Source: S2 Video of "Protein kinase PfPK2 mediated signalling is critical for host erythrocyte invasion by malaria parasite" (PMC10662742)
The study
The authors made a blood-stage parasite line (PfPK2-loxP) in which rapamycin activates a split Cre recombinase that cuts out the PfPK2 gene. They compare rapamycin-treated parasites with DMSO-treated controls to find out what the kinase does in the blood-stage cycle.

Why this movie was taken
It is one of the rapamycin-treated examples; a DMSO control was filmed separately. Ring-stage parasites were treated for 6 h and grown to schizonts, which were held with fresh human erythrocytes in the reversible PKG inhibitor ML10. The inhibitor was washed out and the cells were filmed at 37°C on concanavalin A-coated glass. Single panel, greyscale transmitted-light view, with no fluorescent marker shown. About one frame every 2 s; the printed clock runs from 0 to about 10 min. A scale bar is drawn but its length is not given.

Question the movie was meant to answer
How do merozoites from rapamycin-treated parasites behave when they meet erythrocytes, and what happens to those erythrocytes over the recording?

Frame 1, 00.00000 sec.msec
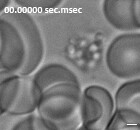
The system is a mature *Plasmodium falciparum* brood surrounded by the erythrocytes it must infect next. In a schizont, daughter merozoites lie packed around a residual body holding haemozoin, the crystalline waste of digested haemoglobin. PKG normally triggers egress: proteases and a pore-forming protein break down the vacuole and then the host membrane, and merozoites scatter. In other work, a released merozoite attaches to an erythrocyte, deforms it strongly, reorients its apical end, secretes rhoptry and microneme proteins to form a tight junction, and enters by actomyosin force within about a minute. The host often then crenates into a spiky echinocyte and later recovers. ML10 washout has released the PKG block, so the film tests which of these steps parasites can complete after the PfPK2 gene has been excised.

Here the brood is a lumpy cluster of refractile bodies around a darker centre, probably the haemozoin. It has no smooth erythrocyte rim, and one small body bulges from its edge, so the parasites are either at the point of egress or just out; a single frame cannot separate these. The neighbouring erythrocytes are smooth-edged, some folded or overlapping, with no clear merozoite attached and no crenation. The folded cell below the cluster is already bent, so its shape cannot be credited to a merozoite.

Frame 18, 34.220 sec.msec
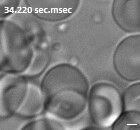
Egress is finished and the brood has moved on to first contact with host cells, so these rapamycin-treated parasites can still leave their host. The merozoites loosened from the cluster within about 6 s, which resolves the earlier doubt: the brood was already free or just breaking out. The dark haemozoin-bearing residual body and several merozoites then came to lie against the erythrocyte beside them, carried probably by flow and sticky surface contacts. Other merozoites remain free, and one now touches the rim of the central erythrocyte.

The strongest host response follows one merozoite across the central pair. It lies over the central cell at about 12 s, appears to dimple it at 14 s and reaches the overlap with the lower cell by 20 to 26 s. The lower cell then puckers around it, and from 28 s a ring-like body lies within that cell's outline. A response that tracks the parasite this closely is probably active deformation; in other work strong deformation needs the parasite's actomyosin motor and precedes most successful entries (PMC4344246). Tilting and refocusing may add to it. The cup-shaped cell also changes shape, but no merozoite is visible on it. Whether the ring-like body is on, under or inside the lower cell is not clear, and there is no crenation.

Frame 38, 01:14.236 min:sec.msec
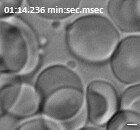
Merozoites are still engaging erythrocytes, but none visibly completes entry. The merozoite on the central erythrocyte's rim crumples the membrane at about 36 s and sits over a sharp notch at 38 s, suggesting active deformation. The notch is shallow by 40 to 42 s and soon gone, yet a merozoite, probably the same one, still sits outside that rim at 74 s. In other work deformation lasts about ten seconds and entry about ten more (PMC4344246), so this parasite deforms its host on time but does not go on to enter.

A second host fails to take it. A fresh erythrocyte drifts in past the cup-shaped cell, which reshapes probably from that contact, and slides over the rim merozoite from about 50 to 64 s. The parasite shows through it and shifts by about its own width, then returns to the central rim as the erythrocyte withdraws and flattens. A free merozoite meets the newcomer's far margin at about 60 s and stays there as a dark body.

The lower cell rounds up around the ring-like body at 48 to 52 s, then relaxes to a lens shape by about 58 s. The body shifts toward the cell's edge and is faint by 74 s, probably through focus, so entry is unproven. Two merozoites remain at the edge of the cell beside the residual body. The hosts stay smooth, without crenation.

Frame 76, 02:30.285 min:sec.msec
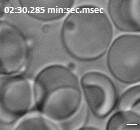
Merozoites still meet erythrocytes without a proven entry, and the best apparent case, on the newly arrived cell, looks more like a host spreading over a parasite. The merozoite-sized dark body stays at the margin until about 100 s and lies inside the outline from about 112 s. Over that time the host rounds up and its margin slides outward past the body by about half a merozoite's width or more, while the body shifts by no more than about half its own width and in a different direction. No invagination or pinching is visible. A merozoite on the host's upper or lower face would look the same, although entry is not excluded.

Another merozoite makes a brief contact and leaves. It had rested in the gap beside this host; at about 140 s it moves to the host's margin, touches it for several seconds without denting it, and is free again by 150 s.

The rim merozoite on the central erythrocyte is clearer: it remains outside after nearly two minutes, so contact is holding while internalisation is not. That fits a block after adhesion, perhaps before junction formation.

The cell beside the residual body has tilted and become less regular, keeping one obvious merozoite at its edge. This is not yet convincing crenation. The cup-shaped cell merely rocks, with no visible parasite driving it.

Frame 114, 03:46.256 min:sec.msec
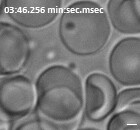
The parasites are still attaching without visible entry, and the strongest apparent invasion now looks weaker. The dark body did not stay inside the rounded erythrocyte's outline: it lay at the extreme margin by about 176 s, then well inside again by 214 to 226 s. The host makes most of this movement. It slides away by most of a merozoite's width and back again by a similar amount or more, while the body keeps nearly the same place beside the rim merozoite. An enclosed parasite should be carried along, so a merozoite held above or below the host fits better, although rolling of the host remains possible.

The rim merozoite on the central erythrocyte is still outside after about three minutes, and its host shows no renewed notch. Contact therefore persists while deformation has probably stopped, consistent with a block before internalisation. Another merozoite drifts between cells and repeatedly touches the erythrocyte that already carries one at its edge, at about 158, 182 and 202 to 222 s, but is free again at 226 s. None of those contacts became lasting attachment.

The erythrocytes remain smooth, with no crenation. The cup-shaped cell turns more upright, probably passively, since no parasite is visible on it.

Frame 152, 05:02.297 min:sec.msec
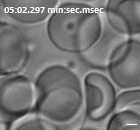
The rounded erythrocyte's merozoite now looks uninvaded: the host slides sideways past a dark body that hardly moves. A new erythrocyte drifts in at about 274 s and settles over its neighbours, probably nudging this host. The host shifts by nearly two merozoite widths between about 270 and 290 s, yet the body keeps its place and so ends up near the cell's centre. An internalised parasite should travel with its host, unless the host rolled. A merozoite stuck to the concanavalin A-coated glass below explains this better.

That also qualifies my earlier reading of the rim merozoite. It remains outside, with a slight gap from the central erythrocyte by 302 s, so its persistence may partly reflect adhesion to glass rather than a held host junction.

The free merozoite returns to the cell already carrying one at its edge by about 252 s and moves along its margin until about 270 s. A bright body of the same size then appears by the central erythrocyte's edge at about 272 s and is not seen again. This sequence suggests that it detached and drifted off rather than entered. The hosts remain uncrenated.

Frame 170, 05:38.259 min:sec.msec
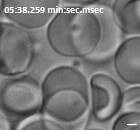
The attached parasites still show no entry, and the rounded erythrocyte keeps moving past its dark body. Between about 302 and 326 s this host slides toward the rim merozoite by roughly a merozoite's width. The body follows by about half its own width at most, and part of that may be apparent, because the overlying erythrocyte's edge crosses it at the same time and alters its contrast. From about 326 to 330 s the whole field shifts together, this host, the body and the rim merozoite by similar amounts, so that step is stage or sample drift and says nothing about entry. A body held mainly by the glass still explains the sequence better than one enclosed in the cell, but this interval adds only modestly to the case.

The rim merozoite still lies outside the central erythrocyte with no notch beside it. The lower cell of the pair shows a faint dark mark, probably the earlier ring-like body refocusing, since it lies in nearly the same place; its depth is unclear. Neighbouring erythrocytes only tilt and resettle, and none forms clear spikes. This differs from the echinocyte response often seen around invasion, which in other work begins about half a minute after entry ends (PMC4344246).

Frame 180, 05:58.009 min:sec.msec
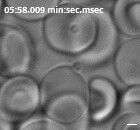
The parasites are still held in contact without visible entry, but the dark body over the rounded erythrocyte turns out to be less firmly fixed than I thought. Between about 344 and 352 s it wobbles sideways and its contrast changes, while the rim merozoite barely moves. The host rocks over the same period, and only part of that motion is shared with the body. My glass-adhesion reading therefore needs loosening: a merozoite tethered to the glass or host surface, or caught beneath the cells, fits better, and only its depth could firmly exclude internalisation.

The rim merozoite stays outside the central erythrocyte. By 358 s the two look closer and the merozoite ring-like, but the focal plane has changed across the field, so this is not evidence of a new junction. The faint mark in the lower cell holds its place until 354 s, then vanishes with refocusing, leaving its depth unresolved.

The erythrocyte by the residual body now has a smooth outline, so its earlier irregularity was probably tilt or focus. None of the hosts is crenated.

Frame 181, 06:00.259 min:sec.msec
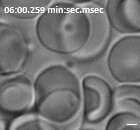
The parasites and their hosts did not visibly change state in these two seconds. All the cells shift together by about the same distance while the focus changes, so the altered erythrocyte contrast, including the cup-shaped cell's, is optical rather than a host response.

The refocus does bear on depth. The body over the rounded erythrocyte and the rim merozoite both change from a ring-like look to a compact dark spot, so they probably lie at similar depths. The rim merozoite is plainly outside the central erythrocyte, and a narrow gap now shows between them, which supports reading their closeness at 358 s as a focus effect. A shared depth favours a merozoite lying on or under the rounded host, but does not exclude one inside it.

A small bright body comes into view beside the erythrocyte near the residual body, possibly its attached merozoite out of focus. The host outlines, now sharper, are still smooth and uncrenated.

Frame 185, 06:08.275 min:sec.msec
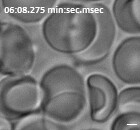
The merozoites still show no entry, but the erythrocyte beside the residual body now looks rougher than its neighbours. Its interior becomes mottled and its margin slightly uneven by about 364 s, and this persists to 368 s, while other hosts viewed in the same focal plane keep clean edges. The small bright body, probably its attached merozoite, now lies against that margin. I was too ready to dismiss this cell's earlier irregularity as tilt or focus: mild crenation or parasite material on its surface is possible, though distinct spikes are still lacking.

The sample drifts sideways and refocuses sharply at about 364 s, so most other changes are optical. The body over the rounded erythrocyte and the rim merozoite fade together and return as blurred dark-and-bright marks, again suggesting similar depths without excluding internalisation. The rim merozoite's apparent merging with a neighbouring cell's edge is therefore not new attachment. The cup-shaped cell tilts slightly, probably passively.

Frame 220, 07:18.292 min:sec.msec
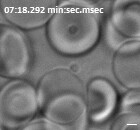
The parasites still show no entry, and adhesion outside the host looks likelier again for both persistent merozoites. The erythrocyte overlying the rounded host slides further over it until the two stack almost concentrically by 438 s, probably by passive settling. Its edge passes across the dark body without carrying it along. The body and the rim merozoite keep nearly the same separation throughout, although the rounded host shifts by about half a merozoite's width, and both turn ring-like together at 438 s. This fits two parasites held at similar depth on the glass, but does not fully exclude one enclosed in a host. The central erythrocyte shows no notch.

The cell beside the residual body looks smooth at 380 to 400 s and again by 436 to 438 s, but mottled from about 402 to 434 s, with the bright body at its margin. Both switches come with a sudden refocus of the whole field, so the roughness is persistent surface texture or attached parasite material seen in one focal plane rather than new crenation. Other hosts tilt and resettle, uncrenated.

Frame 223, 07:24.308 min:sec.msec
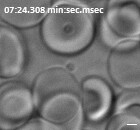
The parasites and erythrocytes scarcely change state over these 6 s, so contact without visible entry continues into the eighth minute. Most of the movement is shared by the whole field and is sample drift. The rim merozoite stays outside the central erythrocyte, with no notch, invagination or pinching. Contact this prolonged without penetration remains consistent with a block before internalisation, although adhesion to the glass could also hold the parasite there.

The body over the rounded erythrocyte shows a small difference. After allowing for the drift, it moves with that host by a fraction of a merozoite's width relative to the rim merozoite, and it stays near the host's centre. This slightly weakens my case that both parasites are fixed to the glass, but the shift is close to measurement error and would suit a surface-attached merozoite as well as an internalised one.

The cup-shaped cell rocks only slightly, and a few neighbours tilt, probably passively. None of the visible hosts has formed spikes.

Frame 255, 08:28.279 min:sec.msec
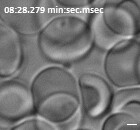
The body over the stacked erythrocytes is now very unlikely to be an internalised parasite, because both possible hosts move without it. From about 466 s the stack separates: one erythrocyte slides away from the rim merozoite by roughly two merozoite widths by 498 s, while the body keeps its distance from that merozoite. By 508 s both erythrocytes shift back toward the rim merozoite, yet the body moves the other way by about half a merozoite's width. A merozoite loosely held on the glass or a cell surface explains this best. It also moves relative to the rim merozoite, so it is not rigidly fixed. Cell rolling remains a weaker alternative.

The rim merozoite now lies almost between the central erythrocyte and the approaching one, but neither membrane folds around it. That contact probably comes from passive cell movement, and entry still does not follow. The sharper margins after about 486 s largely reflect refocusing, and they show no spikes.

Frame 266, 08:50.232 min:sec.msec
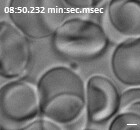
The overlying erythrocytes brush past the rim merozoite without capturing it, so this renewed contact with another host also ends without entry. By 512 to 516 s the stack slides over the merozoite, which shows through the host's margin. It then withdraws, leaving the parasite exposed beside the central erythrocyte by 526 s. No membrane wraps the parasite or is dragged with it, so any bond to that host was weak or absent. In other work few merozoites invade later than 3 minutes after egress (PMC11449297), so by now age alone could explain the lack of response.

The dark body near the far edge of the stack keeps an almost constant distance from the rim merozoite until 522 s while the hosts move across it, further evidence that it is not inside either one. From 526 s it is no longer distinct; detachment, concealment or loss of focus is likelier than sudden entry. The stack also develops a dark transverse crease, probably from tilting or folding of the flexible cells, although parasite-driven deformation cannot be excluded.

The cell near the residual body again looks mottled, but still lacks clear spikes, and the other hosts remain smooth.

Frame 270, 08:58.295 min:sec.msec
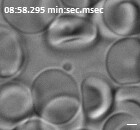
The two stacked erythrocytes are bending and tilting more strongly, but no parasite is visibly driving it. An oblique crease appears at about 532 s, the margin nearest the rim merozoite looks briefly indented at 534 s, and by 536 to 538 s this has become a narrow slit-like fold that persists. After allowing for field drift, the stack also draws away from the rim merozoite by a little more than a merozoite's width, so that parasite is neither pulling on the membrane nor being dragged by it. Flexible discs sliding and tipping against crowded neighbours probably explain the fold. The dark patches within it could be overlapping membranes or the lost dark body hidden between the cells, so parasite-driven deformation remains possible.

The rim merozoite stays outside the central erythrocyte, with no notch beside it; its ring-like look returns with refocusing at 534 s. The cell near the residual body loses much of its mottling at the same moment, so that texture depends partly on focus. No host forms clear spikes.

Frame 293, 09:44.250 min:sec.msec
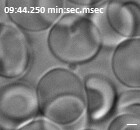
The folded erythrocyte springs open within about 8 s and settles as a broad disc against the rim merozoite, so most of the earlier slit-like fold was reversible bending, as expected of a flexible cell tipping flat. The merozoite then lies wedged between this host and the central erythrocyte from about 546 to 584 s. Neither membrane indents or wraps around it, so nearly 40 s of renewed contact still brings no visible entry.

One crease survives at the host's far margin, and by 576 to 584 s it looks like a pit with a small dark spot at its inner end and a faint line running toward the cell centre. The lost dark body could be pressing there, but a residual fold or an overlapping cell edge would look similar, and no parasite is clearly resolved.

The faint mark in the lower cell of the pair returns at 568 to 576 s and fades again, its depth still unknown. The hosts tilt but remain free of spikes.

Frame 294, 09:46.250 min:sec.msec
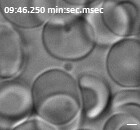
The folded erythrocyte pulls away from the rim merozoite, so this renewed contact also ends without a hold on the host. After field drift is allowed for, its margin retreats by roughly half a merozoite's width, leaving the parasite exposed in a clear gap, still beside the central erythrocyte. No membrane tether stretches between them and no notch remains, so adhesion to this host was probably weak or absent.

At the host's far margin, the spot at the pit's inner end now looks like a compact, merozoite-sized body, and the line running from it has faded. It moves almost with the rim merozoite and lags behind the host, as the lost dark body did. That makes a reappearing merozoite outside the cell likelier than a simple crease, although an overlapping erythrocyte's edge now borders it.

The mark in the lower cell of the pair returns as focus changes, its depth still unresolved. The visible hosts show no spikes, and the cup-shaped cell is unchanged.

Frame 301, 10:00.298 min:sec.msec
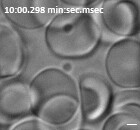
The recording ends with the parasites still outside their hosts as far as can be seen, and the dark body on the upper erythrocyte again behaves as an extracellular merozoite. Between 586 and 600 s this host slides by about half a merozoite's width, while the body keeps an almost constant distance from the rim merozoite. That distance is within about half a merozoite's width of the one before the body was lost from view, so it is probably the same parasite, which hardly moved while its hosts folded and reopened around it. It also becomes compact and sharply dark, supporting a parasite rather than a crease. It sits where a fold or an overlapping cell edge ends, so some local indentation remains possible, but no progressive entry follows.

The rim merozoite remains beside the central erythrocyte without a notch. The mark in the lower cell fades at 600 s as that cell tilts; its depth is unresolved, so this is the one contact where entry cannot be excluded.

No visible host has become spiky. In other work, blocking the AMA1-RON2 junction still lets echinocytes form, whereas blocking PfRh5-basigin leaves deformation without them (PMC4344246). Contact and early deformation without entry or echinocytosis therefore suggest a stop before the junction, around the PfRh5 step or earlier, perhaps through impaired apical-organelle secretion. This film alone cannot show secretion or prove that losing PfPK2 is the cause.

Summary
A *Plasmodium falciparum* schizont releases merozoites that must attach to erythrocytes, deform them, reorient, form a tight junction and enter. Here the brood loosened within about 6 s. Between 12 and 28 s one merozoite crossed the central pair and the lower cell puckered around it, relaxing by about 58 s. At 36 to 44 s another merozoite crumpled and notched the central erythrocyte's rim; it remained outside to the end (10:00). A newly arrived erythrocyte slid over this rim merozoite at about 50 to 64 s and left it behind. A dark body on that erythrocyte looked like a possible invader between 1:52 and 3:46, but the host kept sliding past it, by nearly two merozoite widths at 4:30 to 4:50, while it held its position relative to the rim merozoite, so it was probably extracellular. It was lost from view at 8:46, and a body in nearly the same place had reappeared by 9:46. From about 8:30 to 9:46, passing erythrocytes touched the rim merozoite and withdrew without wrapping it. Hosts folded, tilted and slid, mostly passively, but none became clearly spiky.

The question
The movie answers partly. Merozoites from this rapamycin-treated schizont disperse, touch erythrocytes and probably deform at least two, but none visibly enters in ten minutes. The rim merozoite shows this best: it is outside at 3:46, 8:50 and 10:00. The mark in the lower cell is the main exception, because its depth was never resolved. Erythrocytes bend and resettle reversibly, without clear echinocytosis. In the separately filmed DMSO control, a strongly deformed erythrocyte is spiky by about 1:18 and mostly smooth again by 2:38. The response varies among treated broods: in another rapamycin film an erythrocyte is spiky from about 1:30 and still spiky at the end. Deformation without echinocytes suggests a stop before junction formation, around the PfRh5-basigin step or earlier (PMC4344246), but some normal invasions also lack echinocytosis, and persistent contact may partly be adhesion to glass. Without gene-loss confirmation and more broods, the film cannot assign the failure to PfPK2.

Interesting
1. Deformation started on time and then stopped: the rim notch at 36 to 44 s never returned, and the lower cell relaxed by about 58 s. The merozoites may engage their motor and surface ligands but fail to commit. Confidence is moderate, from two events. Scoring deformation strength and duration across many knockout and control merozoites, with imaging of AMA1 exposure and rhoptry release, would test this.

2. The rim merozoite did not hold a fresh erythrocyte that slid over it at 50 to 64 s, when merozoites are normally still infective; it shifted by about its own width and returned. It may lack exposed adhesins or face the wrong way. Its failure to hold hosts after 8:30 says less, because few merozoites invade beyond 3 minutes after egress (PMC11449297). The failure to hold is fairly clear; its cause is not. Optical tweezers, already used within 3 minutes of egress (PMC11449297), could compare both lines.

3. The erythrocyte beside the residual body looked mottled around 6:08 and again from 6:42 to 7:14, with a bright body at its margin. This could be attached parasite debris or mild membrane injury, but the texture comes and goes with focus, so confidence is low. Three-dimensional membrane imaging with a calcium reporter would distinguish them.

